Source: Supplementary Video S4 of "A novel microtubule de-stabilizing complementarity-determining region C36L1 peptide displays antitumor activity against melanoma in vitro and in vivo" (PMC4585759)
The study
The authors add C36L1, a synthetic 17-amino-acid peptide copied from the light-chain CDR1 of a human antibody fragment, to cultured melanoma cells and examine what it does to the cells and how.

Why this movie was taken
To follow the microtubule cytoskeleton in living cells during incubation with the peptide. Cells were transduced with a baculovirus (CellLight BacMam) carrying tubulin fused to red fluorescent protein, so red reports tubulin; not every cell is brightly labelled. Top row: negative control (understood from the text to be RPMI medium). Bottom row: C36L1, 5 nmol per 1,000 cells according to the Methods. Left: merge of phase contrast and red; right: Tubulin-RFP alone. Time-lapse BioStation fluorescence microscope, 37 °C, 5% CO2. The Methods give one image every 5 min for 8 h, while the Results mention 6 h of monitoring; no clock or scale bar is visible in the frames seen. The line is probably mouse B16F10-Nex2; human A2058 was also used and the labels do not say which.

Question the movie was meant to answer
Do tubulin fluorescence and cell appearance change over time with the peptide, compared with the control, and if so, how and when?

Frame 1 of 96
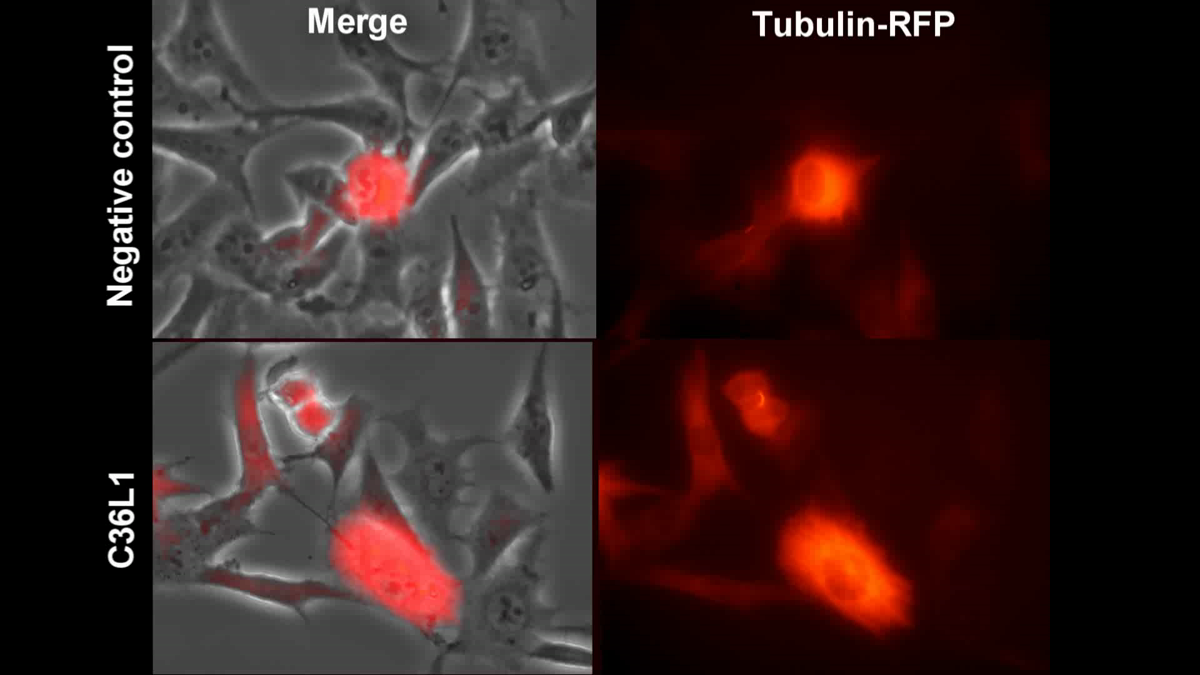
These melanoma cells are adherent and motile, and their shape depends on microtubules, polymers of α/β-tubulin that keep growing and shrinking. Microtubules support long processes, serve as tracks for organelle transport, and are rebuilt into a spindle at division. Tubulin-RFP enters both polymer and the free subunit pool, so in this widefield view brightness mostly reports how much tagged protein a cell holds and how thick it is; single microtubules are not resolved. The experiment asks whether C36L1 disturbs this network or the cell shape it supports.

At the start, both cultures look viable. Most cells are flattened and spindle-shaped or branched, with visible nucleoli, and they touch neighbours through thin processes. Each field has one strongly expressing cell whose tubulin fills the cytoplasm around a dimmer nucleus: compact in the control, broad and well spread with peptide. Their different brightness probably reflects uneven BacMam expression, so each cell is best compared with itself over time.

In the peptide field, a rounded, phase-bright pair has a short, intense tubulin arc at its junction, most likely the bundled microtubules of a midbody in late cytokinesis. That rounding therefore looks mitotic rather than toxic. A short bright streak in a dim control cell may be a similar bundle.

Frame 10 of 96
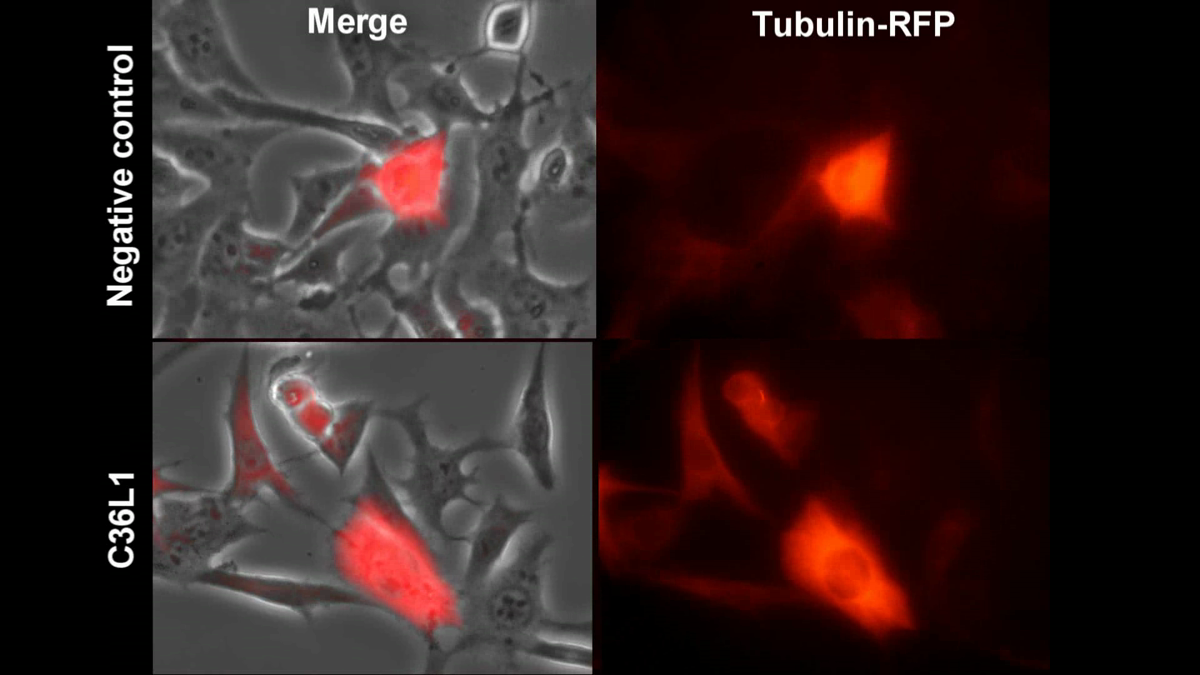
Over this interval the control cells remodel and migrate more than the peptide-treated ones. The bright control cell changes from compact to angular, pushing out a broad, pointed front while a thin tubulin-containing strand still connects to its rear side. This probably reflects actin-driven protrusion, with microtubules extending into the new shape. Two unlabelled control neighbours have rounded and become phase-bright; mitotic entry or detachment are both possible, so rounding alone cannot be read as a peptide effect. The bright streak in the dim control cell has gone, consistent with a transient bundle.

With C36L1, the large expressing cell stays anchored but narrows slightly, and its tubulin signal looks modestly weaker, with the nucleus more clearly outlined. Thinning, bleaching or early loss of tagged tubulin could each explain this. The tubulin arc between the paired cells persists, so that stable bundle has not been dismantled, and the lower cell has lost some of its bright rim, perhaps starting to respread. No microtubule collapse is evident yet.

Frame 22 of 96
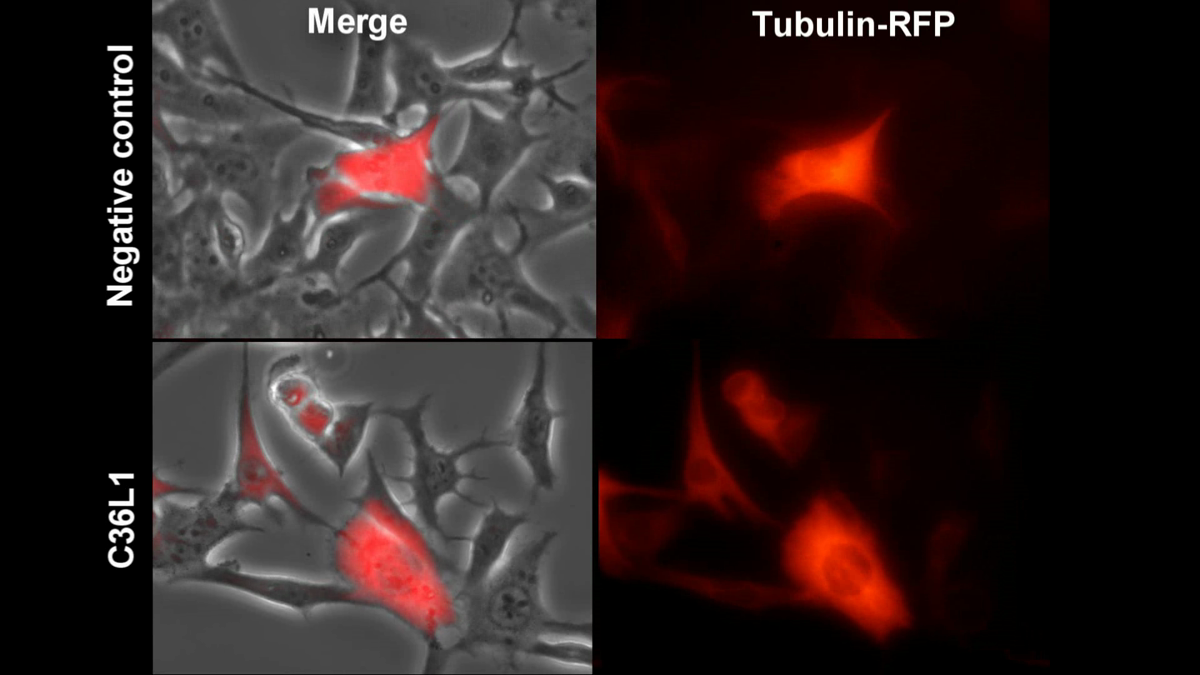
The peptide-treated cells are starting to draw in their margins, while the control cells keep crawling and respreading. With C36L1, the branched unlabelled cells and the dim spindle-shaped cell have narrower bodies and sharper, thinner processes. Adhesions probably hold the tips while the lamella between them withdraws. Tubulin in the spindle-shaped cell still extends into its processes, so this is not wholesale microtubule collapse.

The arc between the paired cells shortens to a faint dot at their junction. A midbody reduced to its remnant around abscission would do this, though a peptide effect or focus shift is possible. The pair stays rounded, so the respreading I suggested earlier is not supported.

The bright control cell stretches into a triangle with concave edges, and the dim strand behind it shortens toward it; this may be a weakly labelled neighbour rather than its tail. The rounded control cells have flattened, so their rounding was reversible. The control cell's total tubulin signal is unchanged, so its slightly lower brightness reflects spreading. The large treated cell loses a little of its total, less than a tenth; bleaching, outflow of focus or early loss of tagged tubulin could each explain so small a change.

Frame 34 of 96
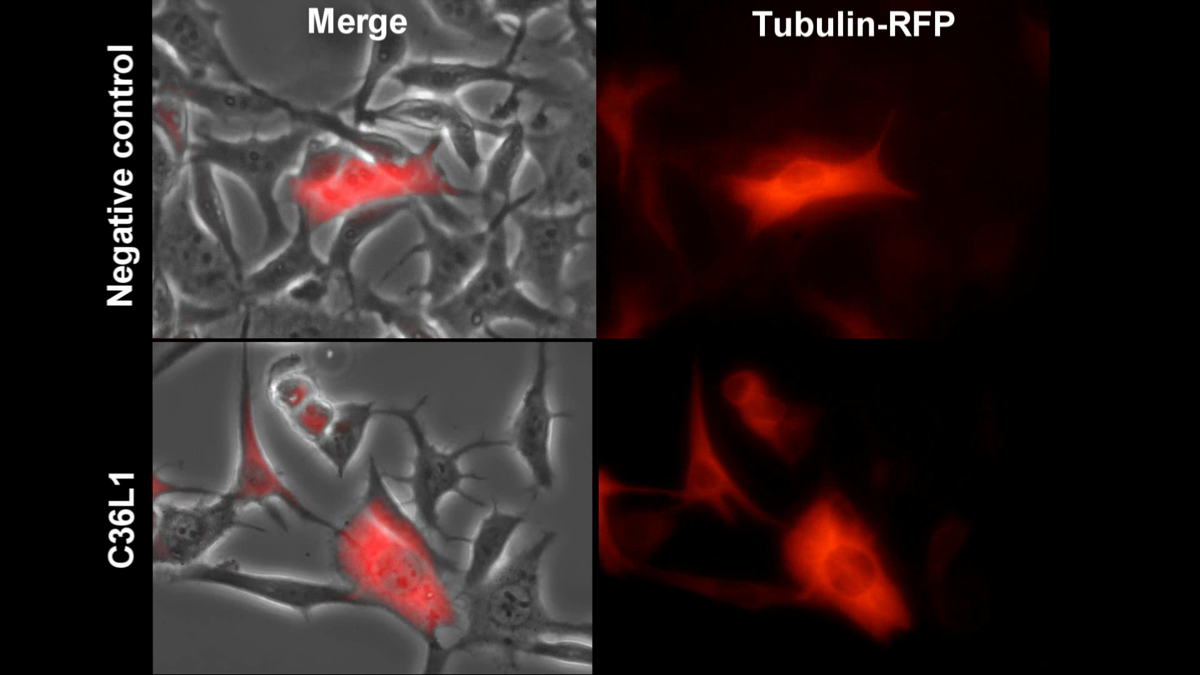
The control culture is still cycling, while the peptide-treated cells have become almost static. Beside the bright control cell, an unlabelled neighbour rounds into a phase-bright ball, splits in two, and its daughters have flattened and elongated by the end of the interval. This implies a working spindle and prompt respreading, although the spindle itself is unlabelled. The bright control cell stretches from a triangle into a bar with pointed processes. Its tubulin fills each new shape, and its nucleus shows more clearly as the body probably thins.

With C36L1, the branched cells hold their positions on thin, spiky processes, and the granular cell near the edge draws in further. The paired cells remain rounded long after their tubulin arc vanished. Against the control daughters, that suggests failed or delayed respreading, so my early view that their rounding was simply mitotic now looks incomplete. Tubulin fades slightly in the large treated cell but still surrounds its nucleus. The control cell dims too, so bleaching remains possible, and network collapse is not evident.

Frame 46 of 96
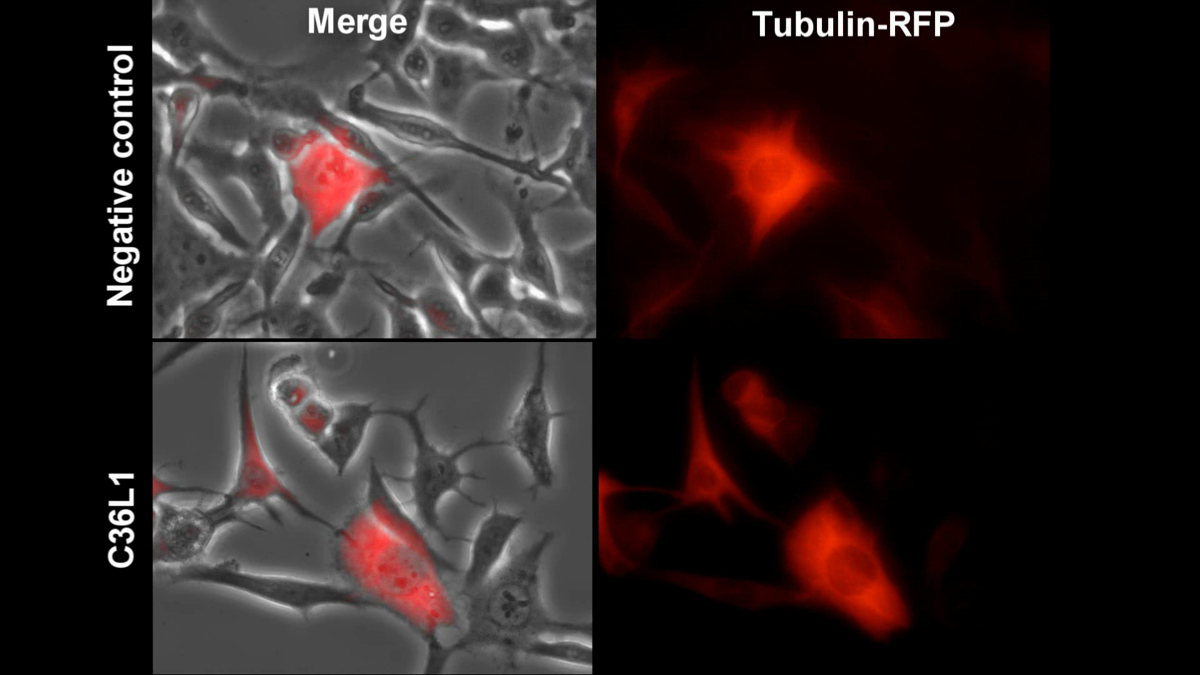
The control cells keep remodelling and dividing, while the treated cells hold their shape or contract. The bright control cell withdraws its long process and gathers into a compact star with short spikes around a central nucleus. This probably combines adhesion release with actomyosin contraction, and its tubulin follows the new outline with almost no change in total signal. Nearby, another unlabelled control cell rounds up, appears as two small bodies, and gives way to flatter cells, most likely a second division.

With C36L1, the granular cell near the edge contracts into a rough, phase-bright body, and the narrow cell at the far side thins and gains a ragged margin. This looks like progressive injury, possibly early death, although no cell visibly fragments or lyses. The paired cells still have not respread.

Tubulin is already declining in treated cells that have not blebbed. Since the start, the large cell and the pair have each lost about a third of their total signal, and the dim neighbour beside the pair fades too. The spindle-shaped cell's body has hardly dimmed, so uniform bleaching does not explain the differences; thickening of that body, unequal bleaching or loss of tagged tubulin could. Shape failure and signal loss are thus running in parallel, and neither clearly comes first.

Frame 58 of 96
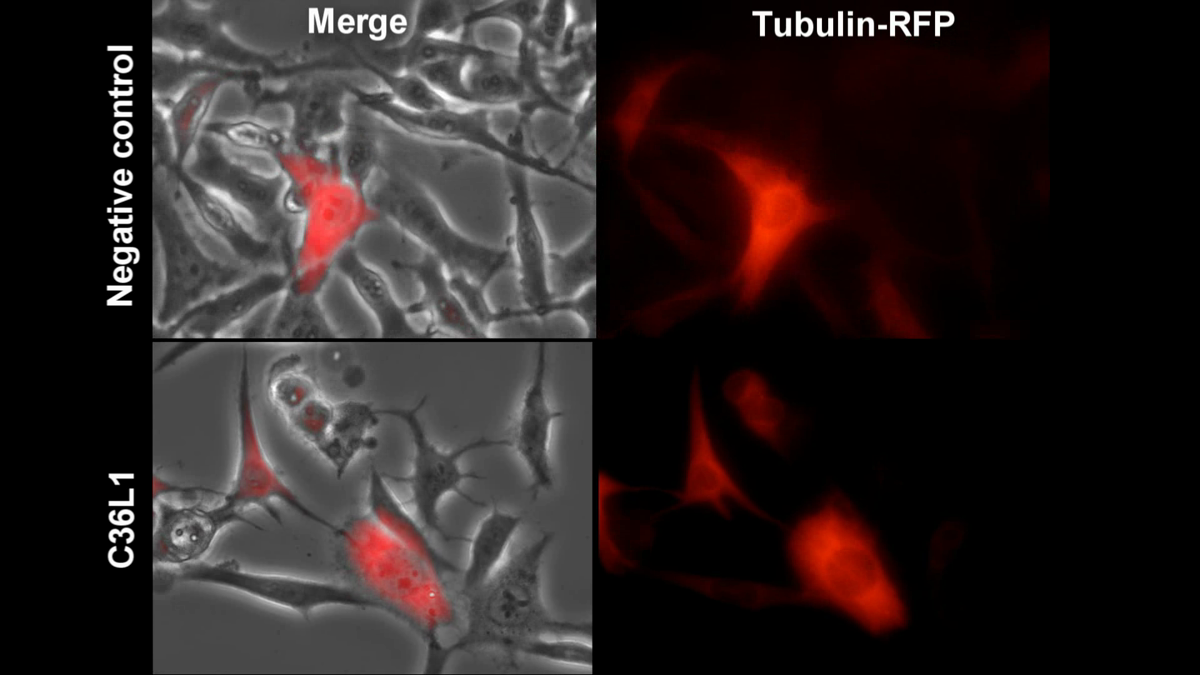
Treated cells now begin to die outright, while the control cells go on crawling. With C36L1, the dark triangular cell beside the rounded pair keeps its angular shape for most of the interval, then abruptly breaks out in blebs, and a dark round body appears nearby, perhaps a shed fragment. Blebbing implies that contracting cortex is pushing out membrane that has lost its support, as in apoptosis, though necrosis can also bleb. This cell carries a dim tubulin label that was fading steadily before any bleb appeared. The granular edge cell collapses into a smoother body with bright inclusions, and its faint tubulin signal drops by more than half in the same image update. Membrane rupture with leakage of tagged tubulin would explain this, so the possible early death noted before looks more likely.

Two patterns of loss therefore coexist: a slow decline in cells that still look intact, and a sudden drop at collapse. The large treated cell draws in slightly, its nuclear outline blurs, which could be focus or early network disorder, and its total signal slips further. The spindle-shaped cell's body keeps its brightness, so loss goes cell by cell.

The bright control cell stretches from a star into a curved, elongated form, with tubulin filling its new arms.

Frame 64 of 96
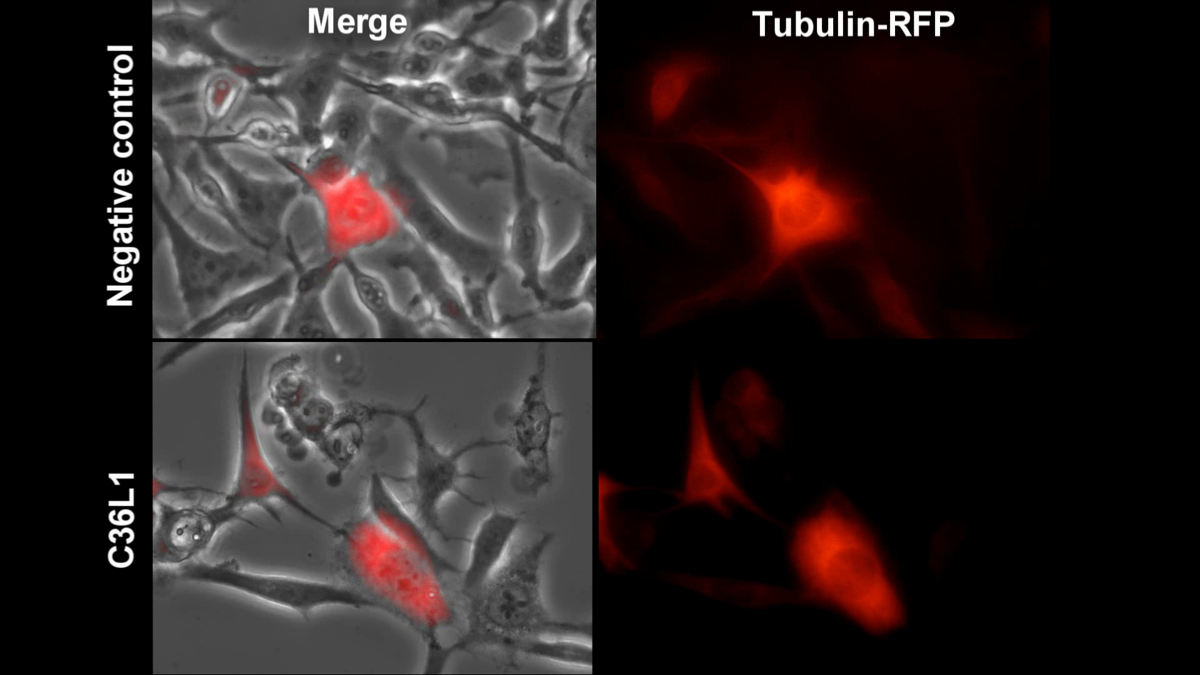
Death is spreading to more of the treated cells, and blebbing now accelerates tubulin loss. The narrow cell at the far side, which had been thinning and growing ragged, breaks into pale blebs between two successive updates of the image. In the same update the dying neighbour of the pair collapses around a sharply outlined nucleus and the pair puts out its first small blebs; one update later the pair carries clusters of large round blebs. The pair had already lost about half its original tubulin signal while rounded and unblebbed, and it now loses roughly a quarter of the remainder in that single update. Bleaching is unlikely to explain the step, because the spindle-shaped cell close by keeps its signal. Leakage through damaged membrane is likely, though proteolysis or dilution into blebs could contribute. So blebbing speeds up a tubulin decline that began earlier, after a long failure to respread.

The large treated cell and branched cell hardly change, so timing still varies from cell to cell.

In control, the bright cell withdraws its lower arm and gathers around its nucleus, leaving a thin tubulin-containing strand behind. The dim control cell rounds without blebs, either entering mitosis or retracting.

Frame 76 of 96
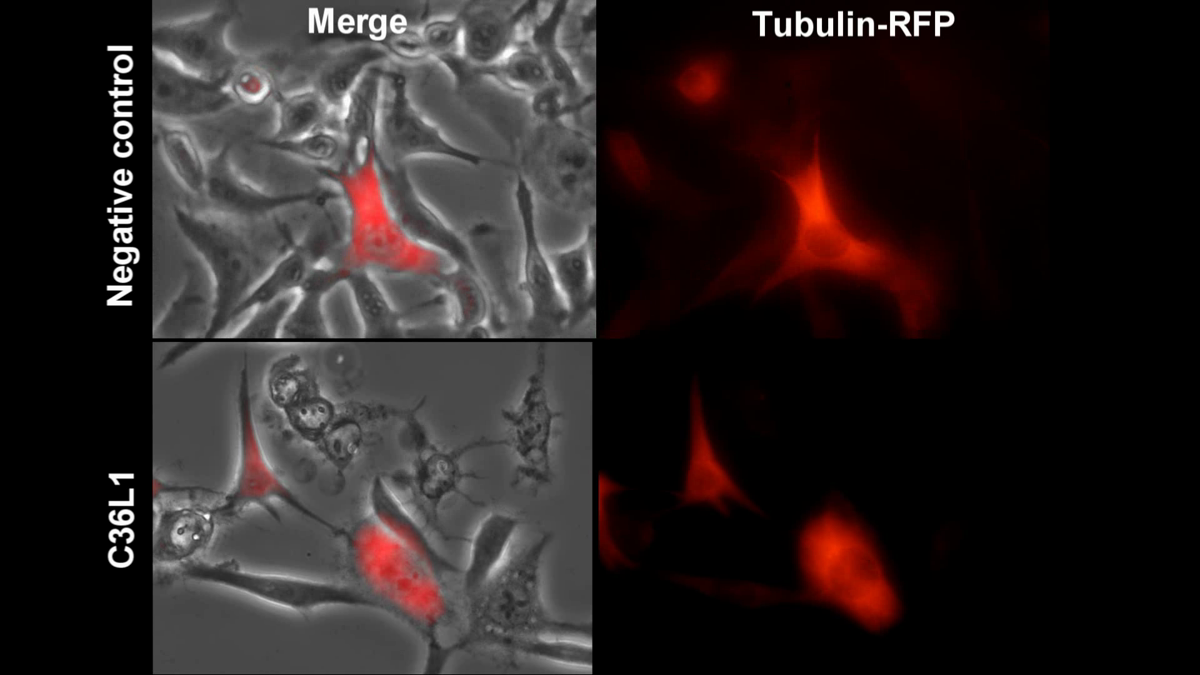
The dying treated cells now lose their contents, and the branched cell that had held out joins them. The pair's remaining tubulin signal falls almost to background within two image updates, while their blebs pale and shrink. The cells are left as ghost-like bodies with round, sharply outlined nuclei and visible nucleoli. This favours membrane rupture and leakage, and the lack of obvious nuclear fragmentation makes a necrotic ending, perhaps secondary to apoptosis, more likely than classical apoptosis alone. The branched cell looks stable until late, then collapses abruptly around its nucleus and puts out a pale bleb, its spiky processes still attached.

In the treated cells that still look alive, tubulin withdraws toward the centre. The spindle-shaped cell keeps a bright body, but the signal retreats from the tip of the process that still reaches toward the large cell. The large cell's tubulin-filled body shrinks inside a thin, granular margin that stays attached. Retracting cytoplasm, leaving thin membrane behind, or shortening of microtubules would both do this; the thinnest parts may also fall below the display's black level.

In control, the bright cell re-extends into a three-armed form, its nucleus displaced toward the broad lower arm. The dim cell becomes a compact, phase-bright ball that keeps its tubulin and does not bleb, consistent with mitosis or retraction; no division is visible.

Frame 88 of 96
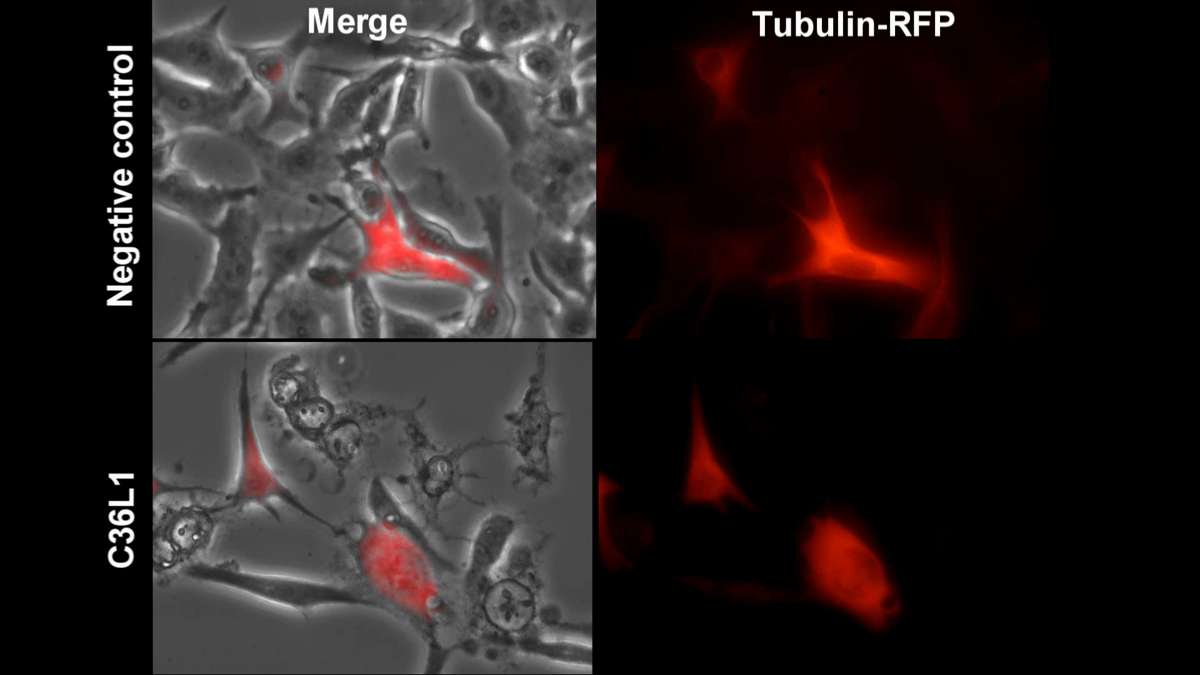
The last large treated cell that still looked intact now begins to bleb, so injury reaches the cell carrying most of the visible tubulin. With C36L1, its tubulin-filled centre keeps shrinking inside the thin attached margin, and its total signal is down to well under half of the starting value before any bleb appears. Then pale, rounded blebs form at both ends within one image update, tubulin dims by about a further tenth, and the lower bleb shows as a tubulin-poor hole. Membrane has probably lifted away from the cortex, with some tagged protein leaking out. The spindle-shaped cell's body keeps its signal through this step, which argues against bleaching, although its outermost process, still present in phase contrast, has lost all visible tubulin. Over the same short interval, the granular neighbour collapses around a sharply outlined nucleus and the adjoining dark cell shortens and roughens. The large cell's nuclear outline had sharpened again before blebbing, so its earlier blur was more likely focus or shape than network disorder.

In control, the dim ball respreads into a pointed cell with tubulin in its processes. A single tubulin-poor nucleus shows while it is still round and again once it has spread, and no second cell appears, so temporary retraction fits better than mitosis. The bright cell elongates its lower arm while its upper arm thins.

